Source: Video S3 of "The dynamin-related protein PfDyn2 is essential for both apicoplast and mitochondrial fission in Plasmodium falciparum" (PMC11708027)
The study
The authors put PfDyn2, a dynamin-related protein of the malaria parasite, under the control of a small molecule (anhydrotetracycline, aTc: protein made when present, knocked down when removed). They film living parasites inside human red blood cells to test what PfDyn2 does during schizogony, the stage when one parasite forms many daughter cells (merozoites).

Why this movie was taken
It is the PfDyn2-sufficient (+aTc) condition, for comparison with parasites lacking PfDyn2. Parasites are PfDyn2-3HAapt-StrepII-mNeonGreen-Tom22; mNeonGreen fused to Tom22 labels the mitochondrion, apparently shown here in magenta. Left: magenta over transmitted light (grey). Right: magenta alone. It is a three-dimensional rendering of AiryScan time-lapse confocal images; the methods give one image every 20 min over 13 h, but the span of this clip is not stated. The movie has more frames than such a series would give, so some may be interpolated. The small printed clock is not legible here. The scale bar appears to be 1 µm.

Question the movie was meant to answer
What do the shape, number and arrangement of mitochondrial structures look like over time in schizonts that have PfDyn2?

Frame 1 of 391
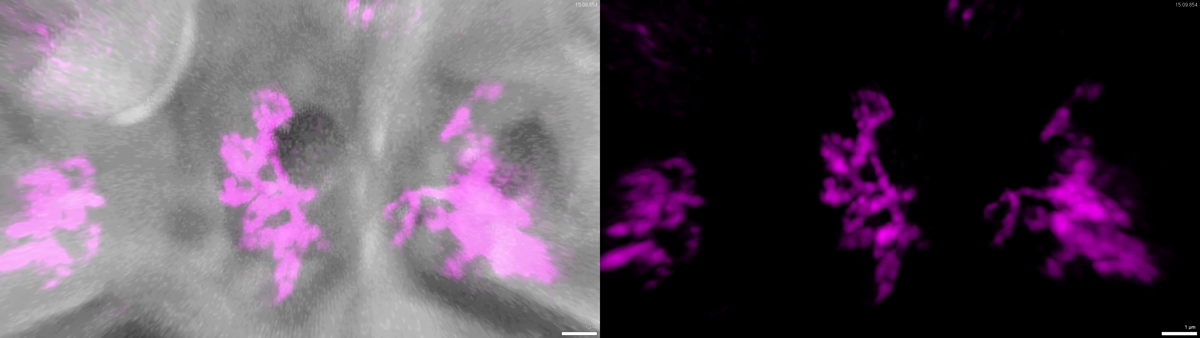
Each *P. falciparum* schizont here is one cell inside a red blood cell, building many merozoites within a shared cytoplasm. Nuclei multiply first, then the plasma membrane closes around each daughter during segmentation. The parasite is known to carry a single mitochondrion, which it cannot make from scratch. It therefore has to enlarge and branch this organelle and finally cut it so that every merozoite inherits a piece. Dynamin-related proteins are GTPases that assemble around membranes and constrict them, making PfDyn2 a candidate for that cut. With aTc present, PfDyn2 is being made, so this movie tests how the mitochondrion behaves when the protein is available.

At the start, the mitochondria are already expanded and branched but not yet parcelled out. Tom22, in the outer membrane, outlines a lobed network in the central parasite, with loops, a thin connecting strand and short side arms that look continuous. It lies against a dark body, probably the hemozoin-filled food vacuole. The neighbouring parasite has a denser mass with a looped branch reaching outward. This fits a schizont before mitochondrial division, although overlap in the rendering could hide small gaps. Nuclei and plasma membranes are unlabelled, so the exact stage is an inference.

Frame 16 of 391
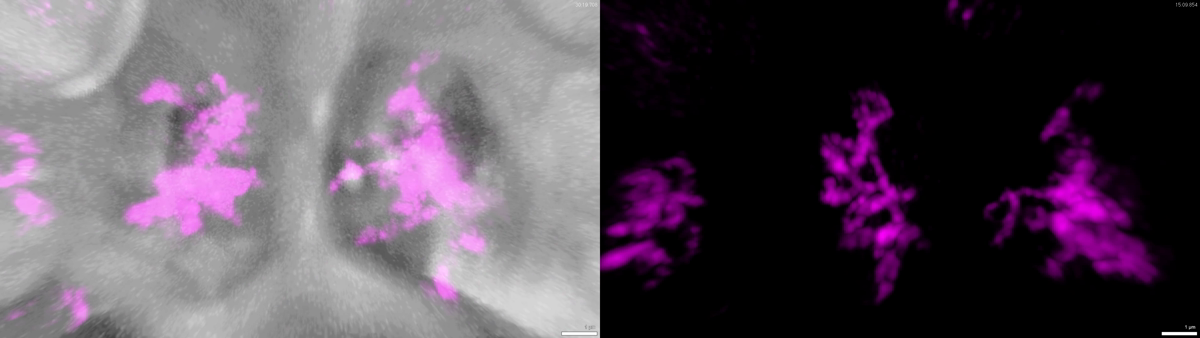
The mitochondrial networks are rearranged while probably remaining in the pre-division state. In the overlay, the central parasite's branched tree is replaced by a compact lower mass joined to an upper lobe beside the dark, probably pigment-filled vacuole, with one piece lying apart. The neighbour's mitochondrion has also lost its long looped branch and is drawn in around a dense core, with small outlying pieces.

This probably combines remodelling of flexible tubules with the parasites turning or shifting, since the dark vacuole has also changed sides relative to the central network. The apparent abruptness reflects sampling: by the overlay's own clock, the step runs from about 15 to 30 minutes, so all of this happened within one 15-minute gap and could have been gradual.

The Tom22-only view still shows the earlier shapes, so the two views are out of step and it cannot confirm the gaps. The separate pieces could be linked by thin, dim tubules, and PfDyn2-dependent fission cannot yet be claimed.

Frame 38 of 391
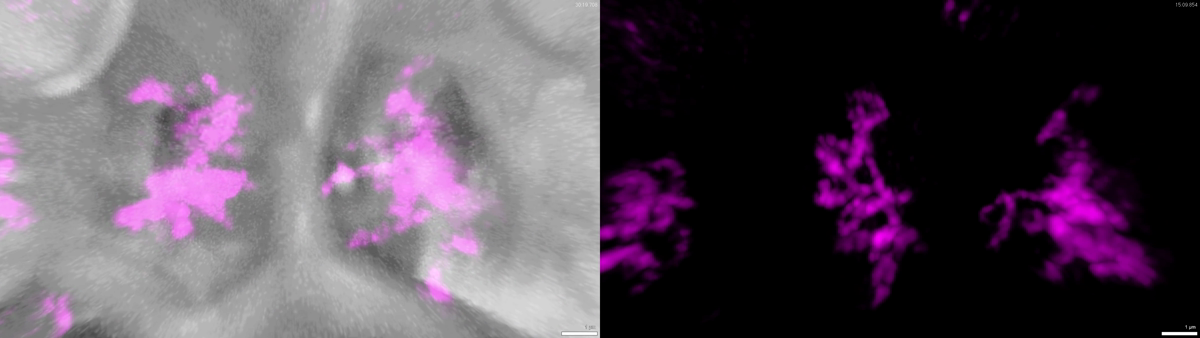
The mitochondria show no convincing remodelling here, and nothing indicates division. In both views, neighbouring parasites and the surrounding red cell outlines drift together by slightly different amounts while each network keeps its form, as expected if the three-dimensional rendering is being slowly turned. My earlier suggestion that the parasites themselves turned therefore needs caution, because a changed viewpoint could explain some of that difference.

The slight change of angle gives a little information about connectivity. In the Tom22-only view, the central parasite's loops and side arms still hang from the same thin strand, and the neighbour keeps its curved branch, so both still look like branched networks before division. In the overlay, the outlying piece beside the dark, probably pigment-filled vacuole remains apart, but so small a turn cannot exclude a dim linking tubule. PfDyn2 may be present without yet cutting, though its location and activity are not visible here.

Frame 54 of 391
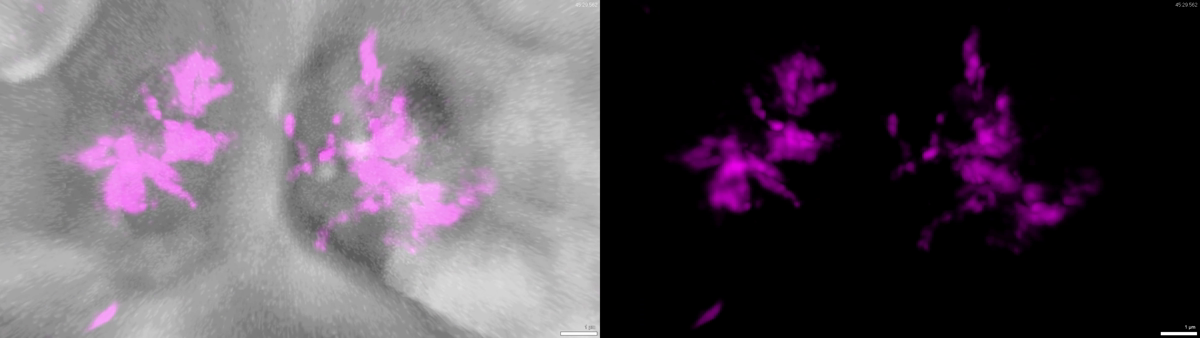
The mitochondria are being reorganised from connected networks into clustered lobes and beaded branches, possibly preparing for division. The Tom22-only view first catches up with the overlay and weakens my earlier reading of an isolated piece: a faint tail links it toward the upper lobe, which joins the lower mass through a narrow neck.

At the next time point, the left-hand parasite has a separate-looking upper lobe, a middle lobe and a lower mass with several radiating arms. Its neighbour has extended arms and small bead-like pieces near its edge. Both views agree on these shapes. In other work, schizont mitochondria spread branches outward toward forming merozoites before being cut, and these arms could be an early version of that.

The beads may be fission products, or swellings on tubules whose thin links are too dim to see. The large, uneven lobes argue against completed parcelling. Parasite rotation probably also contributes, since the neighbour's dark vacuole region has changed shape too.

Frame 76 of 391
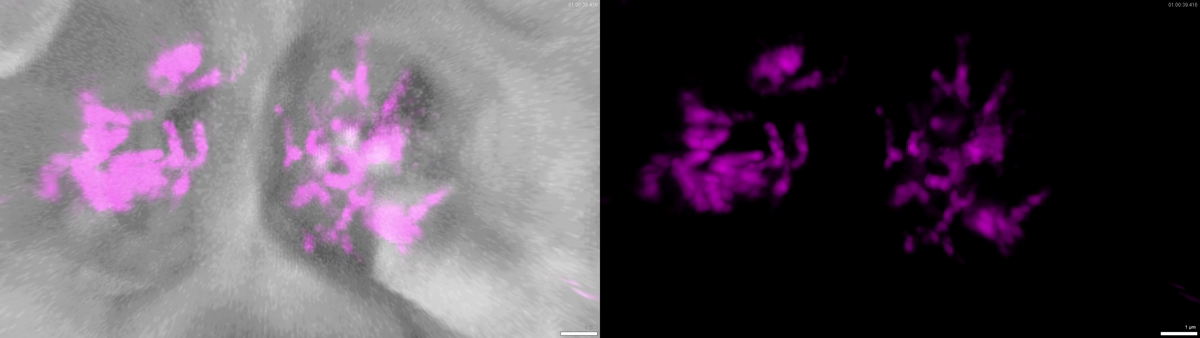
The mitochondria are being drawn out into finger-like branches of more even width, a step that probably prepares them to be shared among daughters. The networks hold still until the next time point appears. Then the neighbour's coarse central mass has opened into many short, forked arms radiating in several directions, with one thicker lobe remaining. The left-hand parasite's lower mass now resolves into side-by-side fingers, with two hooked rods beside the dark, probably pigment-filled vacuole.

In other work, late schizont mitochondria form a cartwheel, with branches reaching toward the developing merozoites before they are cut. The neighbour resembles this, but its merozoites are unlabelled.

Forked pieces where the neighbour's beads lay make it less likely that those beads were finished fission products. The left-hand parasite's upper lobe is now clearly separated from the lower mass in this projection, yet a dim tubule or parasite rotation could explain that. PfDyn2-dependent division remains unproven.

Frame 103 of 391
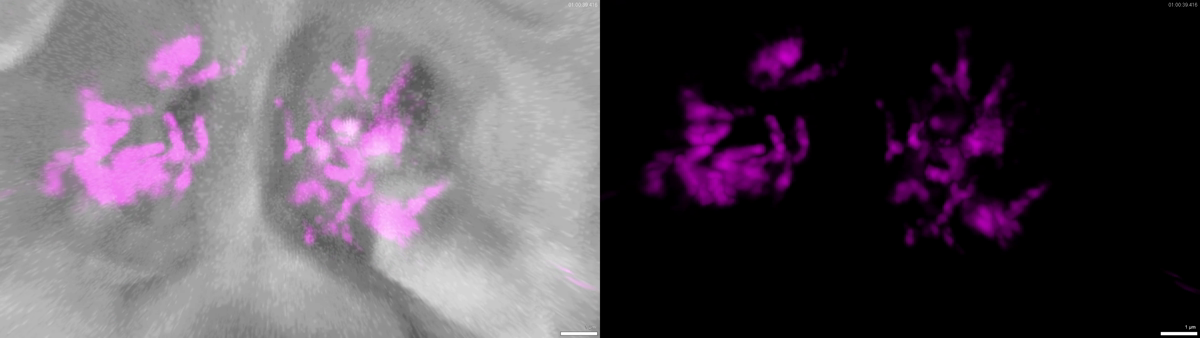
The mitochondria do not visibly remodel over this interval: both parasites keep the same lobes, fingers and forks while the whole rendering turns slightly, so this is still the same biological time point.

The pause does allow a closer look at connectivity. In the left-hand parasite, Tom22 shows the lower mass as closely packed fingers that still run into one another and into the middle lobe through a short neck. One rod beside the dark vacuole is beaded and joins a bulb below it through a thin tubule, while a faint row of beads trails from the middle lobe. Such narrow stretches could be where fission machinery later acts, but they may equally be ordinary variation in tubule width, and PfDyn2 itself is not labelled.

The upper lobe stays apart through the small turn, as does the outermost rod for most of its length. Dim links remain possible, so this fits a branched mitochondrion before, or at most just entering, division.

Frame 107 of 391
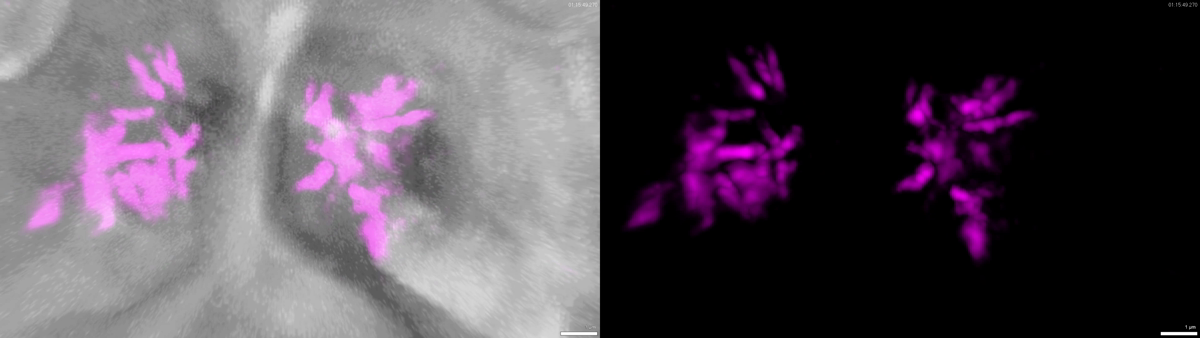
The mitochondria are now being organised into thicker, straighter fingers that fan outward, a layout suited to giving each forming merozoite one branch. At the new time point, 15 minutes later by the printed clock, the right-hand parasite's scattered thin forks and beads give way to stout arms around a central body. The left-hand parasite's upper lobe resolves into a few parallel fingers, while its lower mass keeps a lattice of joined bars.

This strengthens the comparison with the cartwheel described in other work. Loss of the small beads without an increase in fragments argues further against their being finished daughter mitochondria, though they may have fused, retracted or turned out of view. The dark, probably pigment-filled vacuoles have also shifted, so the parasites may have rotated.

Narrow gaps now lie between some right-hand arms and the centre, and one tapered piece sits apart from the left-hand mass. These could be first cuts, but dim necks may remain, so PfDyn2-dependent fission is still unproven.

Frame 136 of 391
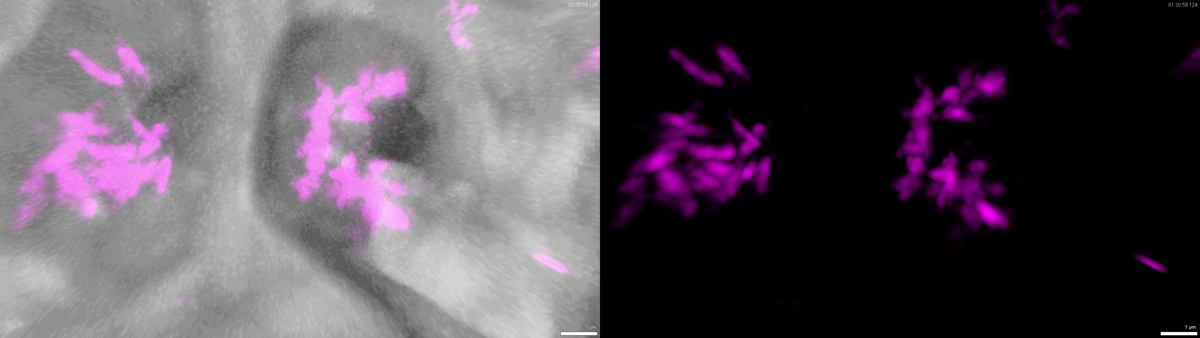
The mitochondria are still being redistributed rather than parcelled out. Nothing moves until the next time point, probably about 15 minutes later. The right-hand parasite then loses its central hub with radiating arms, and its mitochondrion forms a knobbly crescent around the dark, probably pigment-filled vacuole. Forming merozoites typically lie at the schizont's periphery around this vacuole, so the crescent could bring branches close to many of them. It could also be the same cartwheel seen from another side, because the vacuole has shifted too.

In the left-hand parasite, the lower mass now shows slimmer, slanting rods, and the upper lobe remains apart as a few elongated fingers. The tapered piece no longer stands clearly alone, which weakens my suggestion that it had been cut free. The gap between the crescent and the right-hand parasite's lower mass could still hide a dim neck.

A branched mitochondrion and a lone rod also appear nearby, probably in other parasites entering view; they are not evidence of fission here.

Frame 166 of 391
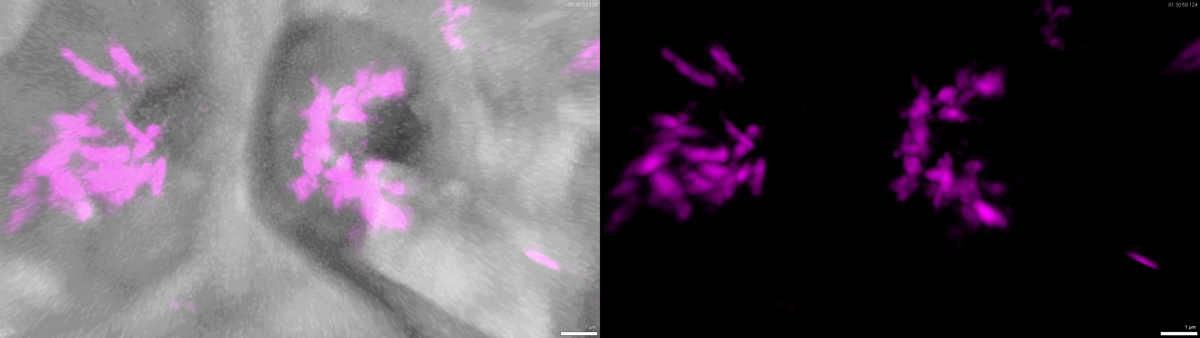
The mitochondria do not visibly remodel here. Both parasites keep the same rods and knobs while the view turns slightly, so this is still one biological time point.

The small turn helps with connectivity. In the left-hand parasite, the upper lobe is two rods, parted from each other and from the lower mass, and the longer one has a faint waist. Much of the lower mass reads as short, similar-sized rods lying close together. One at its edge is nearly ringed by dark gaps, while others still touch or merge. Such rods are what near-complete parcelling would produce, but packed branches of one organelle joined by thin tubules would look alike. The second reading is favoured for now, because Tom22 still joins the lower mass into one body holding more than four fifths of this parasite's projected mitochondrial area.

The right-hand parasite's crescent remains a mostly continuous chain of knobs, with the gap to its lower mass unresolved: only dim Tom22 bridges it. Neither parasite is clearly ahead of the other. PfDyn2-dependent cutting is possible but not shown.

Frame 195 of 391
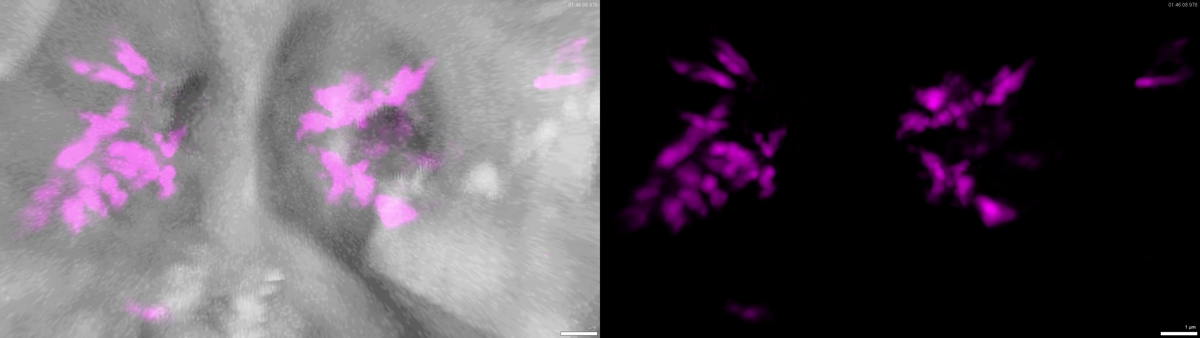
The mitochondria now look more subdivided, as expected if branches are being separated into merozoite-sized portions, but the process is incomplete or uneven. At a new time point, probably about 15 minutes later, the left-hand parasite's packed lower rods resolve into a cluster of rounded, similar-sized lobes, several with dark gaps between them. Its largest continuous Tom22 body falls from more than four fifths to about half of the mitochondrial area. A longer bar with a forked end persists beside the lobes, too large and branched to look like one daughter's share. The lobes could also be branches seen end-on.

The right-hand parasite's crescent has opened into an upper branched band, a lower forked piece and a bright wedge. Dim Tom22 signal across the dark, probably pigment-filled vacuole suggests more mitochondrion at another depth, which could still link these groups.

Bright, rounded bodies have also appeared between the cells, one group with a small Tom22 piece. They may be merozoites released by some other schizont and say nothing about division in these two.

The gaps persist through the slight turn that follows, with no further remodelling. This strengthens the case for fission under way, without proving cuts or showing PfDyn2 making them.

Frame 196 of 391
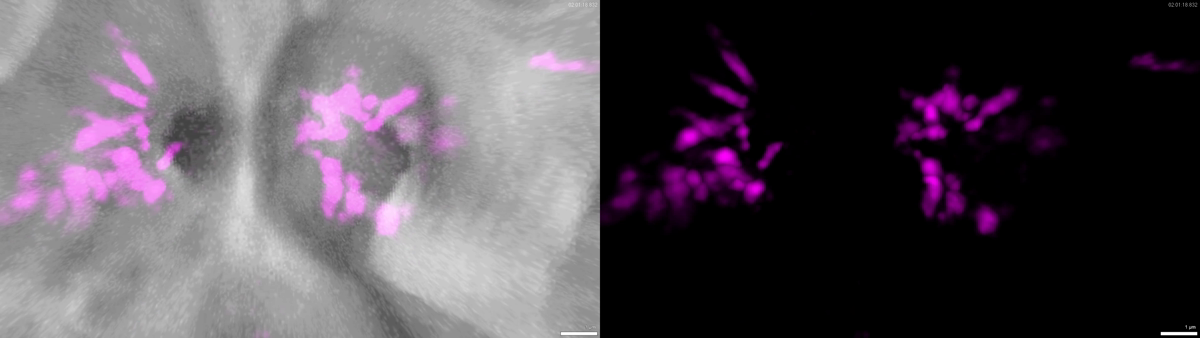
The mitochondria appear to be moving closer to merozoite-sized portions, with more short, similar-sized pieces arranged around the food vacuole. At this new time point, probably about 15 minutes on, the left-hand parasite's two upper rods are slimmer and clearly separate, their inner ends pointing toward a rounder, darker vacuole. The V-shaped piece at the vacuole's edge is replaced by a single short rod, and the long forked bar by a shorter lobe with a beaded chain at its inner end. The lower lobes now spread in a row, several still touching.

In the right-hand parasite, the lower forked piece becomes two side-by-side beaded columns and the wedge a compact body, while the upper band stays knobby and joined.

Fission of the remaining branches would explain this, and beading could mark constrictions not yet cut. Parasite rotation could also separate or foreshorten branches, so individual cuts, and PfDyn2's part in them, remain inferred.

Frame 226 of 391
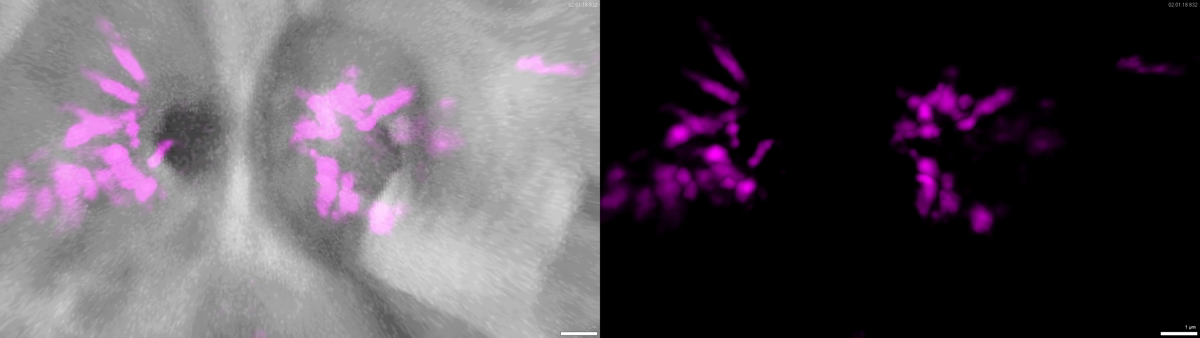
The mitochondria do not visibly remodel here: both parasites keep the same pieces while the view rocks slightly, so this is still one biological time point.

The pause shows that parcelling, if under way, is uneven within a single schizont. In the left-hand parasite, the two upper rods and the short rod at the vacuole's edge stay separate throughout the turn and could already be single-merozoite portions. The middle lobe keeps a bright end, dim outer prongs and an inner chain of beads joined by narrow necks, so it still looks branched. Many lower lobes touch or overlap, and the rendering cannot show whether their membranes are continuous. The right-hand parasite's upper band also remains joined, beside beaded columns. The necks are plausible sites for later cuts, but none visibly narrows or breaks here.

I described the pieces as arranged around the vacuole, but the left-hand parasite's lie mostly on one side of it.

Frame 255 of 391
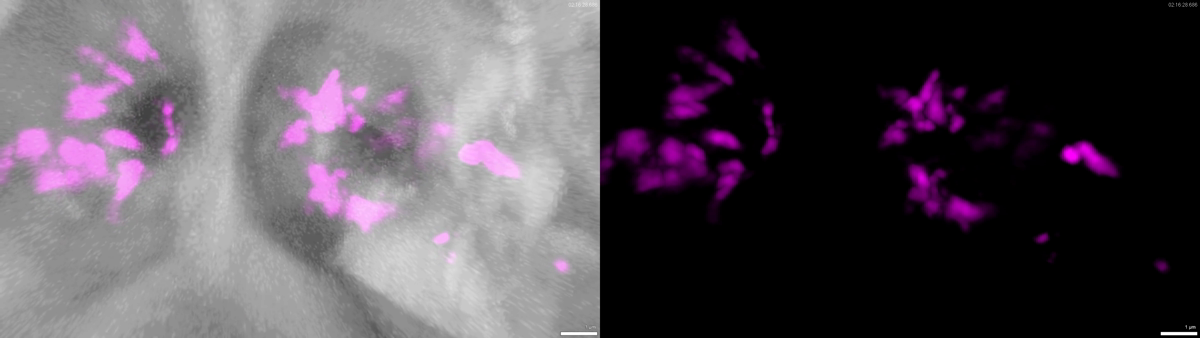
The mitochondria now look more completely divided, with pieces spaced around the food vacuole in a layout that would suit one portion per merozoite. The change comes as a single step to a new time point, 15 minutes later by the printed clock, and nothing remodels afterwards.

In the left-hand parasite, the crowded lower lobes give way to a distinct oval and a tapered piece, both separated by clear gaps and pointing toward the vacuole, while the rest remain clustered. The middle lobe's beaded inner chain is gone, perhaps cut, retracted or turned out of view. A longer beaded rod now lies over the vacuole. If it is the earlier short rod, that rod was foreshortened, and I was too quick to suggest a single-merozoite portion.

The right-hand parasite's upper band becomes a star of still-joined arms with small separate pieces nearby, so division there seems incomplete. A bright, bent Tom22 body and a few small spots have also appeared outside this parasite; they probably belong to other parasites and should not be counted among its products. Rotation could create some gaps, and PfDyn2's role remains inferred.

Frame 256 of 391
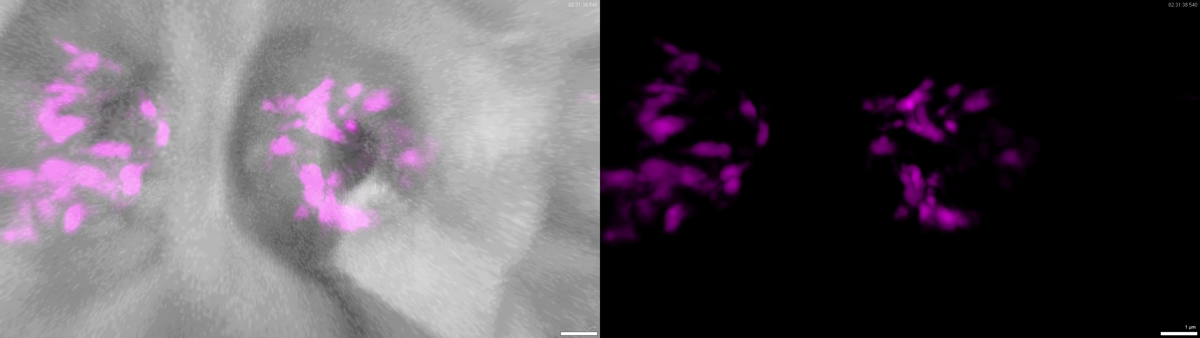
One left-hand branch is probably cut in this step, giving one of the clearest candidates for fission so far. At the new time point, apparently about 15 minutes later, the left-hand parasite's beaded rod over the vacuole is replaced by two short, similar-sized ovals at the vacuole's edge. A gap now lies where a thin neck joined the beads, as expected if fission machinery cut there. However, the ovals remain end to end and close together, so a dim link is possible, and the cut itself fell between time points.

Division is still uneven, and the left-hand parasite as a whole looks no more subdivided than before. The tapered piece is now compact and the middle lobe a bent hook, while the lower lobes run together into a larger mass, part of which lies at the edge of the view. The oval I took for a distinct piece is now a longer bar with a slight waist, so it may not be a finished portion.

The right-hand parasite's star loosens into slimmer rods and small pieces, which, with its lower cluster, more nearly encircle the vacuole. Rotation probably contributes, and PfDyn2's action remains inferred.

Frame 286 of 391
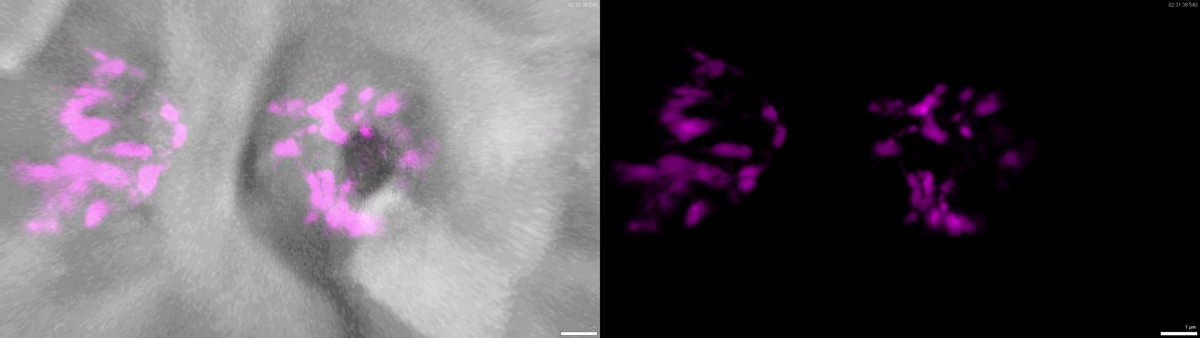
The mitochondria do not visibly remodel here: both parasites keep the same pieces while the view turns slightly, so this is still one biological time point.

The turn tempers my best candidate for fission. The left-hand parasite's two ovals at the vacuole's edge stay distinct, but the gap between them narrows until they almost touch in the overlay. Faint Tom22 signal also runs from the lower oval toward the waisted lobe below. They could be freshly cut neighbours, or swellings on a thin tubule curving around the vacuole. The middle lobe's hook stays continuous and is probably still one branch serving more than one daughter. The short bar beneath it remains clear of its neighbours, making it a better candidate for a separate portion.

In the right-hand parasite, two lower rods now show a dark slit between them, while the upper star's arms still meet at a bright centre. Division therefore still looks uneven, and PfDyn2's action remains unseen.

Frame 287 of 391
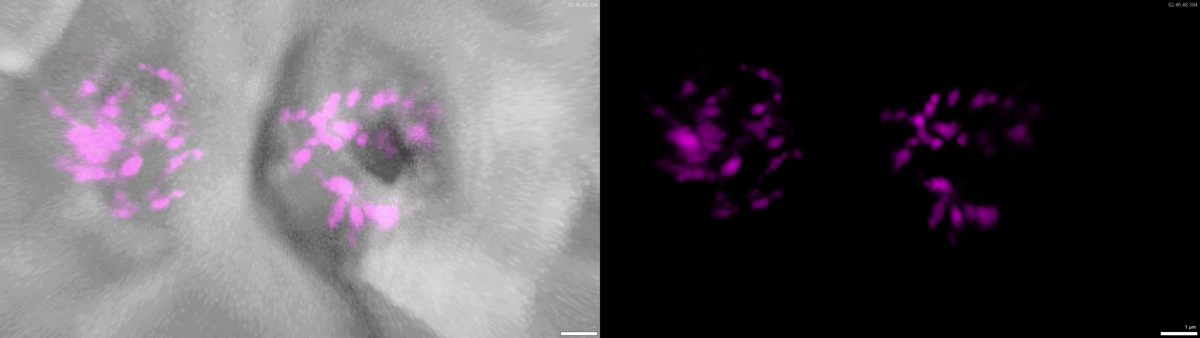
The left-hand parasite's mitochondrion now breaks up into much smaller portions, although a large share of it is still massed together. In one step of about 15 minutes, its coarse rods, hook and waisted lobe give way to many small ovals spread around a broad ring, the typical piece shrinking to about a third of its earlier size. One dense cluster on one side still holds more than half of the projected Tom22 area, so parcelling is incomplete there. Rotation alone could rearrange or foreshorten rods, but would less easily produce so many small, well-spaced pieces, so fission of the outlying branches is likely. Tom22 also dims by about a quarter, which could hide thin links, and part of this parasite lay at the edge of the view before. Individual pieces cannot be traced across the step, and my idea that the hook would serve several daughters can no longer be followed.

The right-hand parasite is at least as subdivided, with no single piece holding half of its Tom22. Its vacuole stays in nearly the same place, making its changes easier to trust: the paired lower rods become a cap with petal-like pieces, one still joined by a thin neck and another nearly free. A dark seam now parts a block from the star's trunk, which remains branched. Small ovals line the vacuole's upper side. PfDyn2 is available here, but its action at these necks is inferred.

